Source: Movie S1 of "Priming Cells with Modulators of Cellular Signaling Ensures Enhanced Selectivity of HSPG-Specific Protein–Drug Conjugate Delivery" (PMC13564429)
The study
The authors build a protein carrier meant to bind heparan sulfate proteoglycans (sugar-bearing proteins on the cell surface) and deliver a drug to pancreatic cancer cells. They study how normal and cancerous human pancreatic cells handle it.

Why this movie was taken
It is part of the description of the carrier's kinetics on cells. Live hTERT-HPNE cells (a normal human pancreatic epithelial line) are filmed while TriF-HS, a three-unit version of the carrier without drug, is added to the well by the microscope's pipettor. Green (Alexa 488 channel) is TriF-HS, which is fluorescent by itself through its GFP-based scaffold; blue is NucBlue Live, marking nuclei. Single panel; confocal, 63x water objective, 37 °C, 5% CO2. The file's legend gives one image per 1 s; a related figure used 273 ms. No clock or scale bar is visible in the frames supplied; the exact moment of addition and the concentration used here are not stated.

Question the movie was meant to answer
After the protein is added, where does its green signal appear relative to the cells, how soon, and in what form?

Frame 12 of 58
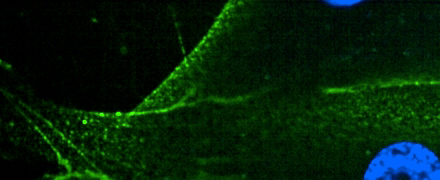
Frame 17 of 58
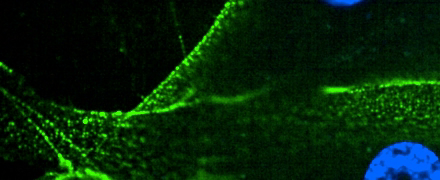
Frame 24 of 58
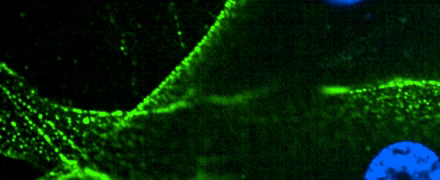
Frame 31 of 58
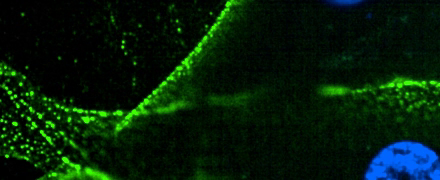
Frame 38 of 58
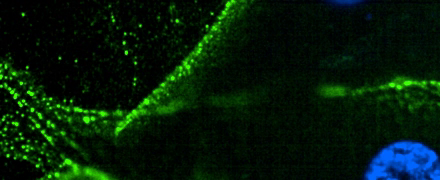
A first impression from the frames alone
The carrier coat coarsens: a continuous border line breaks into compact rounded blobs, and fine speckles beside it give way to fewer, larger spots. Seen: the border is a nearly continuous line around frames 15-20. It becomes scalloped by frames 23-25 and by frames 28-33 consists of two round blobs plus a rod that shortens, with gaps and separate beads beside it. The nearby speckles look finer and denser at frames 15-18 than at frames 21-29, when the membrane between them is darker. This differs from the thin lamella, where the notes found no clear drop in spot number. Known: multivalent proteins can cross-link polyanionic chains. Inference: local coarsening or bead-like break-up of a carrier-proteoglycan film could coexist with filling of fixed patches. Focal drift and saturation of the brightest pixels are strong rivals.

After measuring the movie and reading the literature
Coarsening carrier coat is mostly focus drift
In one movie the green drug-carrier coat seems to break up into fewer, larger blobs, but the speckles show no excess of merging and fade row by row as the focal plane slides down towards the glass.

The direct tests (locked-focus z-stacks, raw unsaturated data, one-unit carrier, heparinase, FRAP) could not be run. What follows rests on one movie, one speckled area and one border.

A trivalent heparan-sulfate-binding protein coats live pancreatic cells in green. The first reader saw the coat coarsen. Does the coat reorganise, or does the microscope leave it?

The appearance is there. Spots fall from 53 at frame 18 to 30 at frame 30, and widen. The border ends as beads, but three of its gaps are already visible in frames 12-18, and 34-62 border pixels are clipped in frames 19-29. The rod shortens while doubling in width: blurring, not contraction.

Merging is not found among the speckles. Going from 53 to 30 spots would need 23 merges; the score at frame 30 is 1, and it never exceeds chance in frames 22-32, although it recovers 2.7 of 3 and 14.5 of 18 synthetic merges. Ripening is unlikely too: only 5 of 23 surviving spots brighten, and mean signal halves between frames 19 and 35.

Focus drift is measured independently. Between frames 15 and 30 the upper nucleus loses 46% of its blue signal and the lower nucleus about 2%, so bleaching does not explain it. Fixed dots in the cell-free gap emerge as the glass seems to come into focus. Speckle contrast peaks first far from the border and last beside it (rho -0.92; 3 of 3 column blocks agree), as a sloping membrane leaving the section would do. That drift causes the coarsening is inferred.

Several measurements do not fit neatly. Blur alone should lower contrast, yet it holds to frame 37. Lower-nucleus sharpness falls mostly after frame 29. The left-cell body lacks the row order, and spot positions turn over as much in the lamella, where number does not fall, as beside the border. From frame 15 the merge score reaches 6 at frame 27, without a null for that start. An ordered wave of uptake is not directly excluded.

The border stays open. Its profile changes, and one gap becomes stable at about frame 22. Three of three segments dim in parallel without transfer, but clipping weakens that test.

The source paper reports GPC4 clustering by this carrier in a 30-min assay and cites this movie for accumulation and vesicles; surface condensates of FGF with heparan sulfate are published. Clustering is plausible and known; this movie does not show it coarsening. No figure or supplement could be opened.

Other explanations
Not mutually exclusive.
1. Merging or coarsening of a carrier-proteoglycan film in the speckled area: about 5%. For: the paper reports that TriF-HS clusters GPC4; score of 6 from frame 15. Against: about 1 apparent merge where 23 are needed, no excess over the null, falling total signal. Ripening, in which small spots feed large ones, would not be caught by the merge score, but only 5 of 23 survivors brighten.
2. Real bead-like break-up of the border only: about 8%, not excluded. For: x~403 gap from about frame 22 and a changing profile. Against: 3 other gaps already there in frames 12-18; signal in 3 of 3 border segments falls in parallel from frame 22 to 34 (13238/17453/23718 to 11909/15998/21376), with no transfer. Clipping makes both tests weak.
3. Endocytosis removing spots: about 5% as main cause. The paper argues for ultrafast uptake and cites this movie for endocytic vesicles. An ordered wave of uptake could mimic the row order, but would not dim one nucleus, widen the rod or bring up the gap dots. Not directly tested.
4. Bleaching: minor. The lower nucleus loses about 2% while the upper loses 46%, and green dots in the gap brighten.
5. Lateral drift: small overall (green -0.6 px, nucleus -0.1 px at frame 30); local movement of the lamella was not measured.

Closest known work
PMC13564429 (opened by passages): same carrier and cell line, diffuse-to-puncta GPC4 clustering at 30 min; differs in time scale and assay, and does not describe this coarsening in what I read.
PMC8891335 (opened by passages), nearest outside paper: eGFP-bFGF forms heparan-sulfate-dependent condensates on cell surfaces, reduced by heparinase III and absent in HS-deficient CHO-677; in vitro droplets merge and recover after bleaching. Same FGF-HS idea, different FGF without the engineered trivalent scaffold. Nothing is left as shown new: merging is not found here.
PMC11974749 (abstract only): heparan sulfate condensates with a positively charged partner adhere to cell membranes.
PMC8392455 and PMC8504119 (abstracts only): multimeric FGFR ligands cluster FGFR1 and speed its uptake; another receptor.

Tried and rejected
A first merge count (two early spots within 2.6 px) was too tight for 5 px spacing; replaced by a 4 px score with shift null and synthetic merges. The Spearman over overlapping bands (-0.96) was replaced by non-overlapping rows (-0.92). Whole lower-nucleus brightness is partly clipped, so unclipped pixels were used. Rod widths after about frame 41 come from unstable fits and are not used. Threshold-relative counts rise late by picking up noise. Bead counting in clipped border frames was rejected. A pure-blur model reproduces loss of spots but not the held contrast. Frame 58 nearly repeats frame 57. The nuclear image jumps at frames 6-7, perhaps a focus step or display change on addition; it precedes the finding.

